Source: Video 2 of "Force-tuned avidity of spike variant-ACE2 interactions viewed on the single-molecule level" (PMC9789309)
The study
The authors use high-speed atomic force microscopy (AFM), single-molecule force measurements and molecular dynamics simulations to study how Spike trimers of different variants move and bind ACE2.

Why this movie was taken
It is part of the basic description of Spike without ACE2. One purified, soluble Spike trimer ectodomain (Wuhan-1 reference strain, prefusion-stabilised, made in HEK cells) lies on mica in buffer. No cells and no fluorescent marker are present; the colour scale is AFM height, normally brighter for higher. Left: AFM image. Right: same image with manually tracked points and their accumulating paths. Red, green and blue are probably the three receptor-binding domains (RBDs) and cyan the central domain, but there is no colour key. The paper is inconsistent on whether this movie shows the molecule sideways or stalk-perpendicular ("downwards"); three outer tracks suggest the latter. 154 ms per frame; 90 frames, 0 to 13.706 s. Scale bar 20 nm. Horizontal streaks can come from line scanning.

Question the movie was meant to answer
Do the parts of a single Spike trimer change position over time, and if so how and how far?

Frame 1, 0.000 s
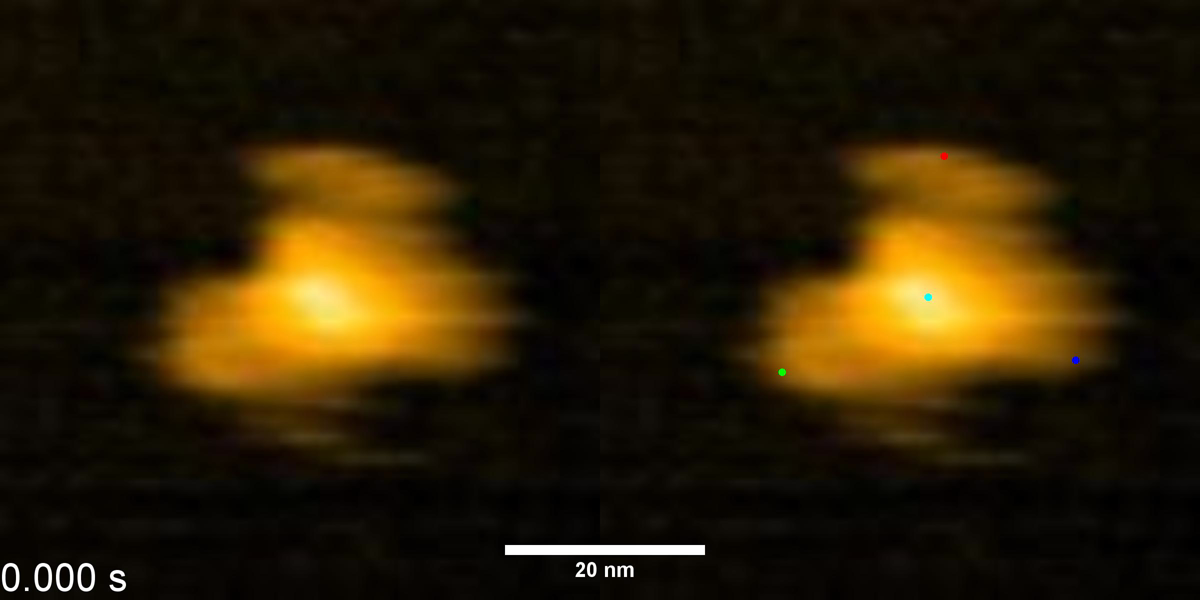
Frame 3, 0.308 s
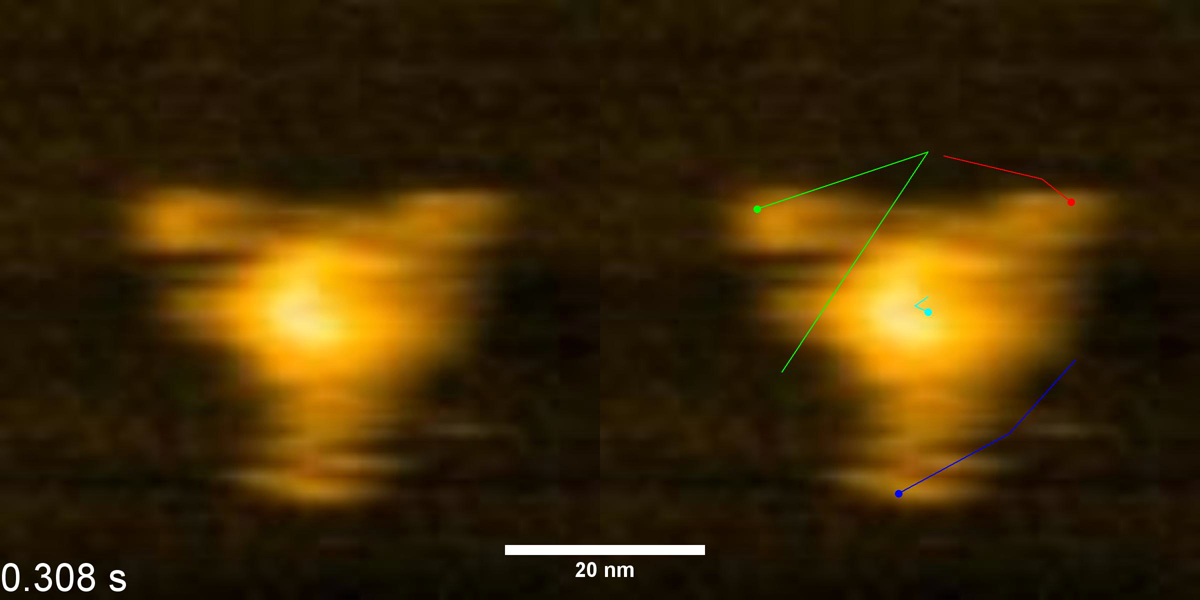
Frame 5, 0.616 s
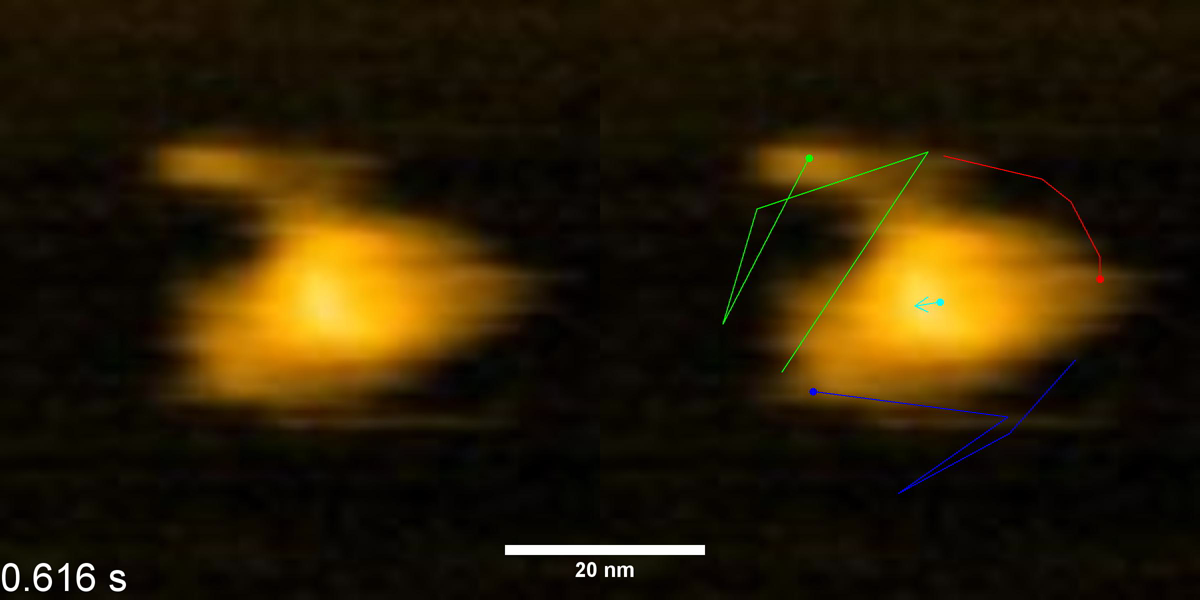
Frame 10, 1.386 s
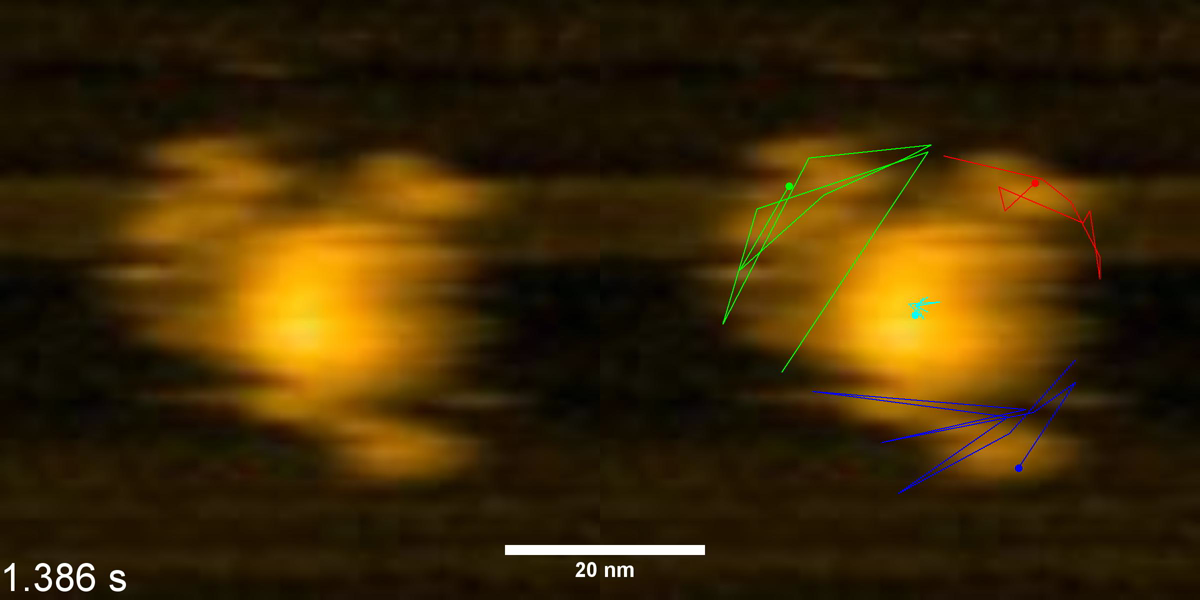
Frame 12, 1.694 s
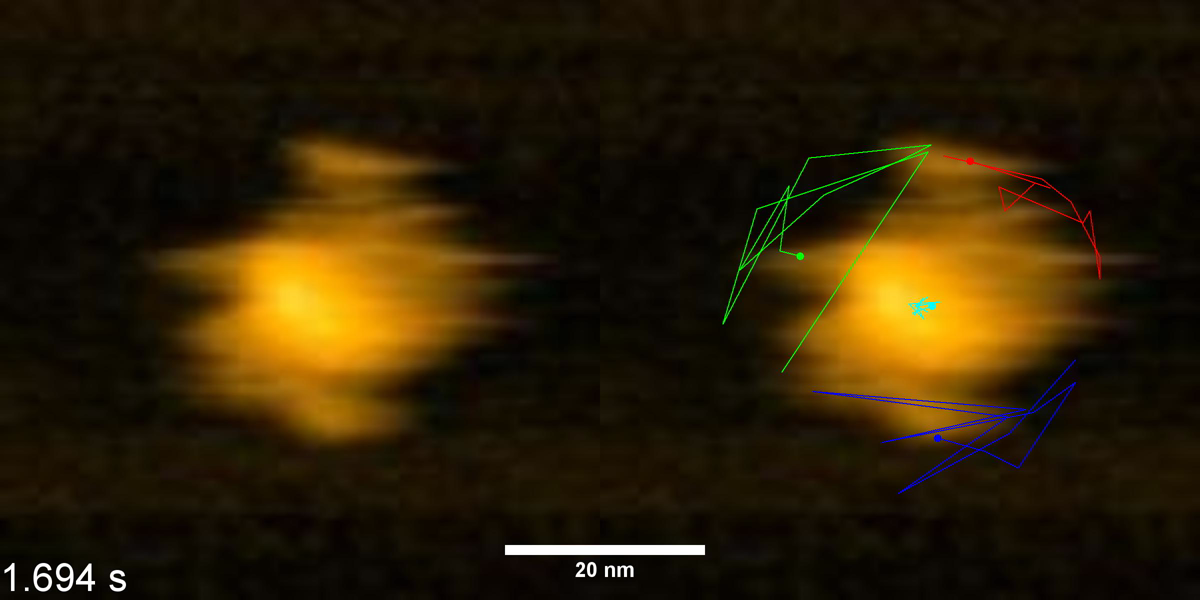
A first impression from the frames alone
Lobes are resolved as stationary heads and then jump, so the movie may time release from mica rather than intrinsic hinge motion. Seen: lobes often appear as rounded heads that hold still for one or more 154 ms frames, then stand 10-20 nm away in the next frame; many large swings reverse at once. Established: a free protein domain on a nanometre-scale tether in water should explore 10 nm in about microseconds, so it should appear only as a blur or streaks. Inference: something holds the domains at each position, most likely weak mica adhesion or contact with a neighbouring domain, and jumps mark release. The apparent speed would then describe the surface, while the accessible range describes the tether.

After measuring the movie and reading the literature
Spike arm "speed" depends on filming rate
In five AFM movies of Spike, tracked parts moved about as far in one frame as in two, so their nm-per-second speed depends on how often they are filmed; some arms also stay parked for about two seconds, for a reason the movies do not test.

What sets the holds was not tested: surface, salt, tip force and frame rate were never varied on one molecule, and my tip-bias, Delta-lag and pixel-hold tests crashed.

The reader saw Spike lobes hold as rounded heads, then jump, and proposed release from mica. The jumps are real: 7.0-9.5 nm per frame against 1.4 nm for the core. The holds are real for 2 of 3 lobes. Green (frames 38-50) and blue (52-64) each stay within about 2 nm per step for 1.8 s, longer than shuffling explains, and this is visible by eye. Red has none. Reversals are uninformative: 59 of 84 large swings reverse, as in shuffled positions.

The useful test is time lag. A lobe travelling at a real speed goes further in two frames than in one. In 17 of 17 tracks from Movies 1-5 the ratio is only 0.94-1.20, so the mean in this movie falls from 53 to 27 nm/s merely by dropping alternate frames. But motion is not memoryless: in all 17 tracks steps are smaller than in shuffled tracks (46-89%), so lobes sample a local, slowly shifting territory rather than the whole sector.

Within a frame, rows above the core shift about 1 nm in 1.5 ms against 5 nm one frame later, but below the core the contrast vanishes, and in Movie 5 it reverses. Persistence of heads over milliseconds is therefore only suggested.

Parked episodes occur in 7 of 17 tracks. In Movie 5 two lobes barely move while the third does, arguing against a uniform tip effect. Yet quiet windows coincide in Movie 4 and overlap in Movie 5, so whole-molecule, imaging or tracking causes remain open. Mica adhesion is the likeliest cause by inference, since free diffusion is far too fast (textbook estimate); contact with the core is a serious rival for blue.

The paper mentions stochastic RBD-mica interactions and plots trajectories and speeds, without lag or dwell analysis in what I read. N234Q controls for forced opening, not dwell. Delta Movie 14 runs at 0.365 s per frame and its 206 frames match Supp. Fig. 2's Delta N, so the nm/s comparison probably mixes intervals; Delta's smaller angle per frame is nevertheless real.

Interval-independent displacement on mica is established for disordered tails (PMC9776203), and the group's follow-up uses one interval (PMC13528683). This is a new case of a known limitation: the range is informative, the speed is not a hinge rate, and mica as the cause is unproven.

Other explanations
(1) Parking by contact with core or neighbour, about 25%: for, blue is tucked against the lower-right core; against, green parks as a projecting head. (2) Tip pushing or release, about 10%, also a possible contributor: for, loosely held domains tapped at 3 nm amplitude; against, mobile and parked lobes in one image. Direction bias not tested; the authors report no noticeable dragging. (3) Tracking, raster or filtering effects, about 10% for holds: for, coincident quiet windows in Movies 4 and 5 and merged lobes clicked by hand; against, holds visible by eye in the main movie. (4) Intrinsic hinge, about 5% for the holds. A steady hinge motion at about 50 nm/s predicts lag-2 near twice lag-1 and fails in 17 of 17 tracks; intrinsic switching faster than 154 ms is not excluded.

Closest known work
Nearest: PMC9776203 (opened, passages), disordered tails on mica by HS-AFM. Same: displacement independent of time interval, autocorrelation zero beyond lag 0, weak mica attachment, mica concern stated. Differs: imaging rate varied and tip bias tested there; disordered tails, not folded Spike lobes. Left as new: the same flat lag response in Spike lobes, though with residual territory memory, plus parked episodes, and what it implies for this paper's nm/s. PMC13528683 (opened, passages): same group's Spike follow-up; speed as distance per frame at about 160 ms throughout; discusses mica for opening and extension; no lag or dwell analysis in passages read. PMC7883093 (not opened, abstract): S1 adsorption at oxides. PMC7496922 (not opened, abstract): HS-AFM tip can disrupt binding.

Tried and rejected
Reversal as evidence of release: rejected. Holds in all lobes: rejected for red. Landing anywhere in the sector each frame, my own earlier wording: rejected, steps are only 46-89% of shuffled. Line-pitch spectra: not relied on. First row-variogram run invalid, core mask caught the scale bar, replaced by a check. First multi-movie tracking run returned nothing, replaced by a check. Tip-direction skew, longer lags, Delta lag and pixel-difference test crashed; nothing is claimed from them.

